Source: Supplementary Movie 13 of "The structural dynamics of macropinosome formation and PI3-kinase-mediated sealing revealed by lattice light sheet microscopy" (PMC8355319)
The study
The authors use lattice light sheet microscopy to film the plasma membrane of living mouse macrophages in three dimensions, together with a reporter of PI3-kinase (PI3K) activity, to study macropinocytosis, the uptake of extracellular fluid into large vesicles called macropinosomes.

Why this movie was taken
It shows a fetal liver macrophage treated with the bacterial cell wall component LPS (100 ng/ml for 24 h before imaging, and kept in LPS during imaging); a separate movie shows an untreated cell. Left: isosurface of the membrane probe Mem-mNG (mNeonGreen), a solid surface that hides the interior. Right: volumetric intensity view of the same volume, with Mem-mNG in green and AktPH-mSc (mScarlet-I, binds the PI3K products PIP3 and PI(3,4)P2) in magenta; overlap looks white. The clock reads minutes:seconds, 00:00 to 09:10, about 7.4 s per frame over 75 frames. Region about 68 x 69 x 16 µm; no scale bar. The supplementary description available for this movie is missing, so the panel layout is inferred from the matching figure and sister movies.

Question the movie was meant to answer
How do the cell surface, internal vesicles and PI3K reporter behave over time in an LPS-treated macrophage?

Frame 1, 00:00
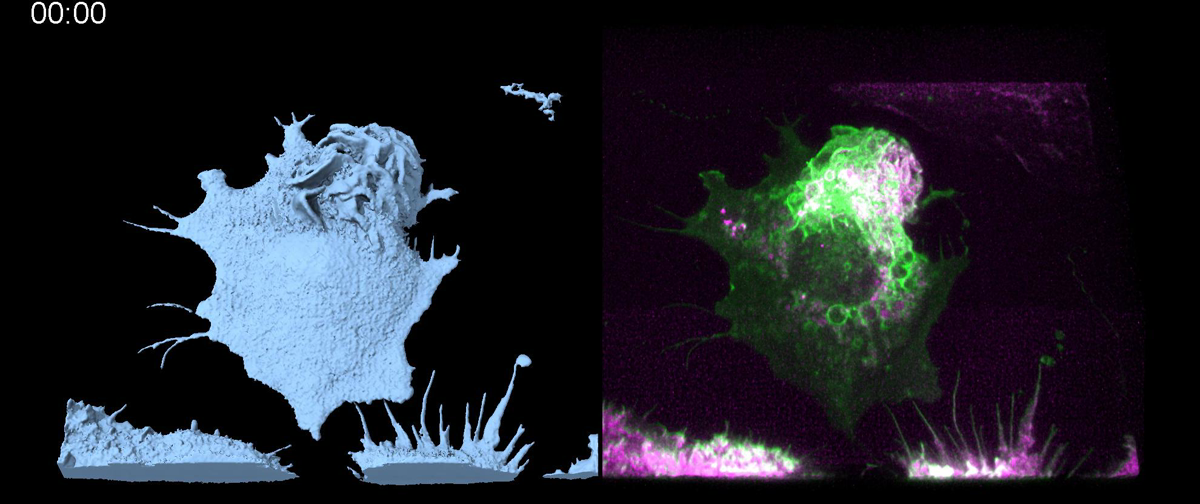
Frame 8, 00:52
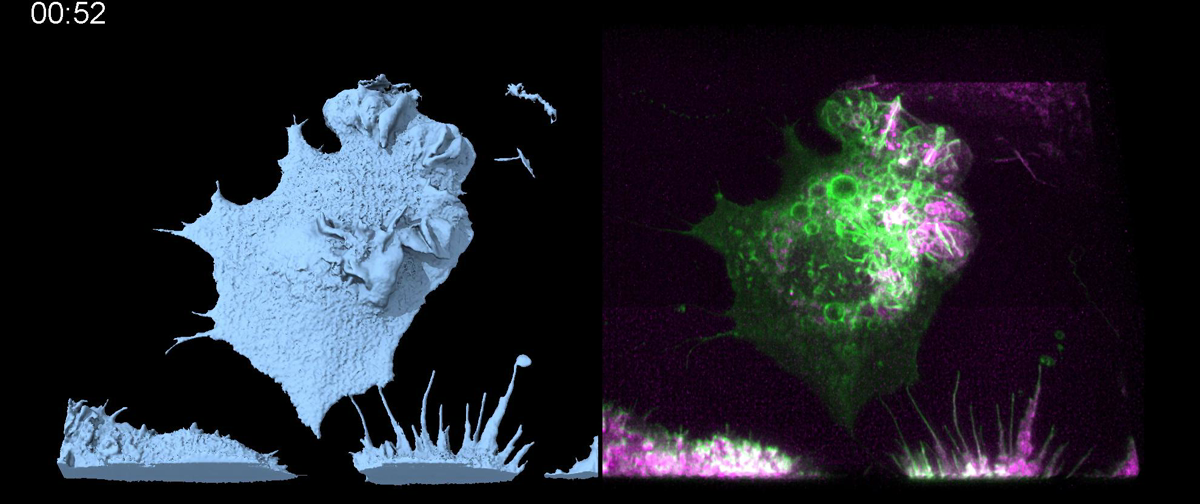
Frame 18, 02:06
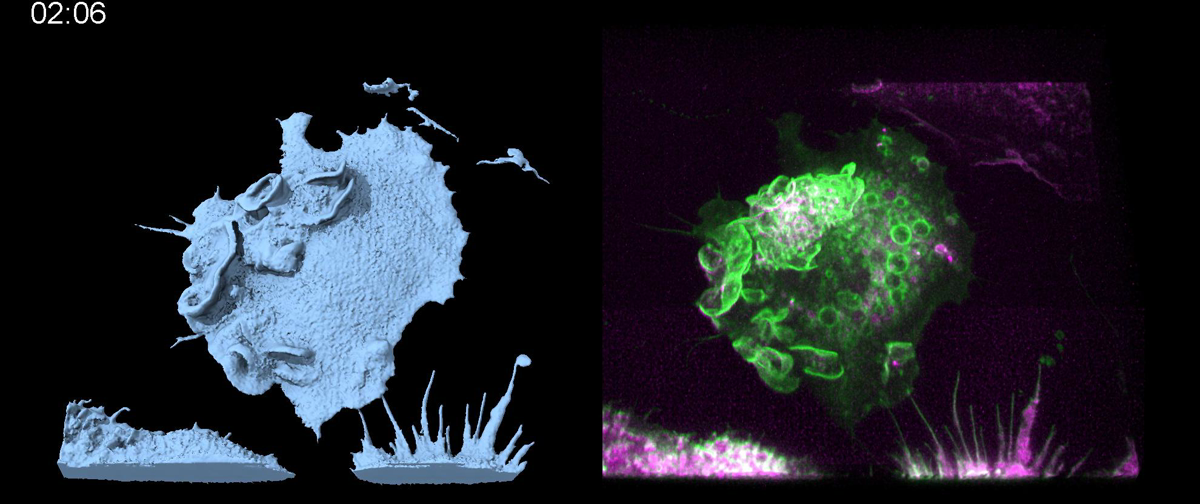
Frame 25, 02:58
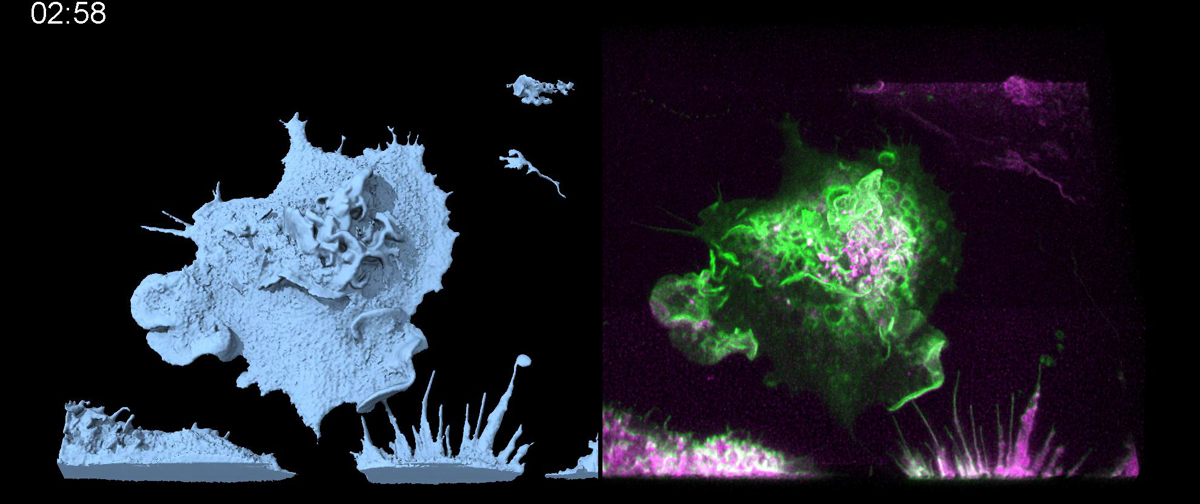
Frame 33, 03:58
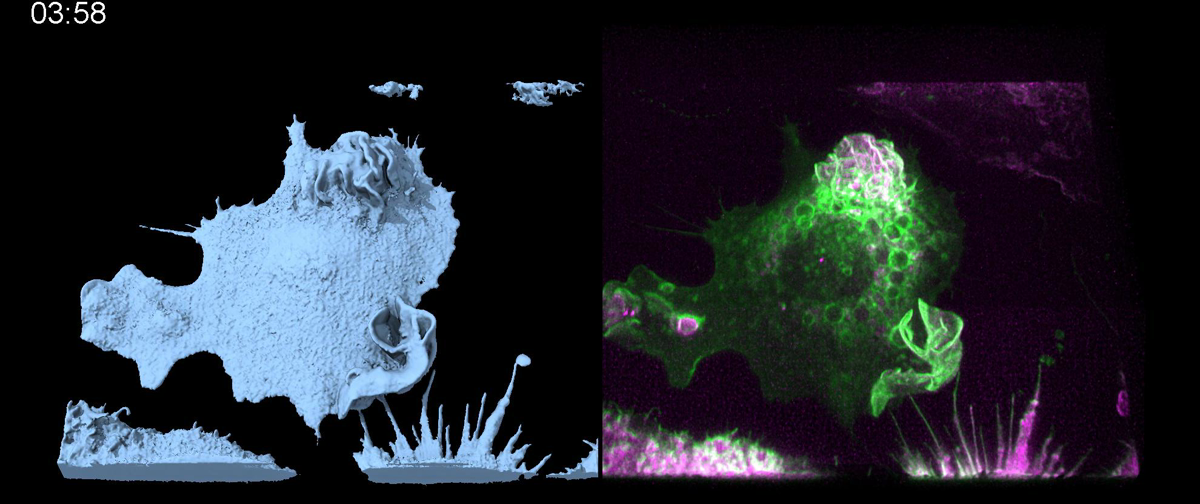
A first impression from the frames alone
Straight needle-like rods stand on the surface as the ruffles collapse. Seen: between about 01:14 and 01:59, as the folds flatten, thin straight rods remain on the dorsal surface. Some form V shapes or cast long shadows, and one projects past the edge. Similar thin lines appear briefly near 04:42. The notes describe only sheets. Established: LPS-activated macrophages have been reported to make ruffles supported by filopodia-like actin 'tent poles'. Inference: the rods may be the stiff bundles left when the membrane veil between them falls. They could instead be edge-on remnants of sheets or newly grown filopodia.

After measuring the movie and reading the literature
Thin spikes outlast collapsing ruffles on one macrophage
On one LPS-treated fetal liver macrophage, a few straight thin spikes about 4-6 µm long stood for up to tens of seconds where membrane folds had just flattened, in two clear episodes, although the paper calls such filopodia-like structures very rare or absent in these cells.

Not testable here: whether the rods contain actin, whether they existed as ribs before the folds fell, and whether LPS causes them. That needs an actin or fascin label, raw volumes, faster frames and more cells. What follows is one cell.

As the first ruffle patch flattens, about 6-8 straight thin rods stand on or beside the old pole. Three of them, at the right and upper margins, appear as thin lines in the separate volume view, about 0.4 µm wide at most and with little PI3K reporter. Shadows of the rods are narrow, which sheets seen edge-on would not generally give; one arm casts a wedge, so some sheet remained there.

The clearest case is rod B. In frames 9-11 it is the straight upper edge of a wedge-shaped ruffle, tip already past the membrane. By frames 12-13 the wedge has shrunk and the line stands free, about 4-6 µm long, then swings through tens of degrees. Two upper rods arise at ruffle peaks. The rest were not traced. A second collapse at frames 37-39 leaves a spike with a long shadow, in the surface view only; frames 28-30 are ambiguous. So there are two clear episodes.

Several measurements go against the rib reading. Rod B's visible length rises from 25 to 40 px, as growth would give. The V jumps several µm between frames 14 and 15, so its identity is uncertain. Later large sheets collapse without leaving rods. New filopodia or drawn-out membrane threads remain open.

The event was found in 0 of 5 other movies. None was seen in untreated fetal liver Movies 14 and 1 or in coarse samples of Movies 15 and 7. The RAW264.7 movie is full of rods, so the eye test finds rods where they exist.

The source paper suggests tentpoles may be unique to RAW264.7; its reply to reviewers says both 'exceedingly rare' in these primary cells and not seen in FLM. Fig. 7 skips the minute concerned; Supplementary Fig. 3 shows lamellar ruffles on an FLM. The nearest paper opened, PMC8375126, describes poles in RAW ruffles that twist during or after collapse or appear late.

What is left is a modest exception: a known structure, or something that looks like it, in one cell of a type where the authors call it rare or absent. Counting rods over the ten LPS and ten control cells would settle its frequency.

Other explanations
1. New filopodia grown at ruffle edges during collapse. For: tips extend past the sheet and rod B lengthens in frames 10-11; most rods have no traced source. Against: rod B sits on a pre-existing straight ruffle edge. About 0.28; differs little from the best explanation without actin data.
2. Sheet drawn out into a thread (membrane tether or retraction fibre) with no actin bundle. For: a broad peak tapers to a rod; no actin channel. Against: straight in free medium with no visible distal attachment. About 0.15.
3. Sheets seen edge-on. For: one arm casts a wedge shadow at frames 15-16. Against: narrow rod-shaped shadows, thin lines in the volume view for three rods, persistence while swinging. About 0.05 for the set.
4. Surface-rendering or deskew artefact, or debris. Against: agreement of two renderings for three rods, attachment and movement. About 0.02. The fixed off-edge diagonal is a separate object.

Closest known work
PMC8375126 (LLAMA, opened), the nearest: LLSM of LPS-treated RAW264.7; tent poles are filopodia embedded in ruffles; in 9 of 10 sampled ruffles the pole pair twisted during or after collapse of the connecting ruffle; in 5 the poles appeared only in the terminal phase; ruffle types form a continuum. Same: rods tied to collapsing ruffles under LPS. Different: here a fetal liver macrophage, and free rods on a flat surface with no twisting or macropinosome that I could attribute. What is left as new is only the cell type, in one cell.
Condon et al. 2018 J Cell Biol: not openable, known only through the papers above.
PMC8042924 (opened): Rac1-induced RPE1 ruffles without tent poles, filopodia decreasing as ruffles form.
PMC11507850 (abstract only): linear ruffles have columnar spike-like and veil-like structures.
PMC8355319: the source, opened.

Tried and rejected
Edge-on sheets: rejected for most rods by shadows and swinging, with volume support for three. Rendering artefact or repeated frames: rejected. Off-edge diagonal piece as a rod of this cell: rejected, magenta-rich and fixed. AktPH enrichment on rods: only 5-7 grey levels, not claimed. Link to macropinosome closure: not claimed, since magenta clusters already filled the area. LPS versus untreated comparison of counts: not possible with one LPS cell, and Movie 14 has a coarser surface and a different view. Volume confirmation of the frame 37-39 spike: tried and failed, the bright cell body hides it.

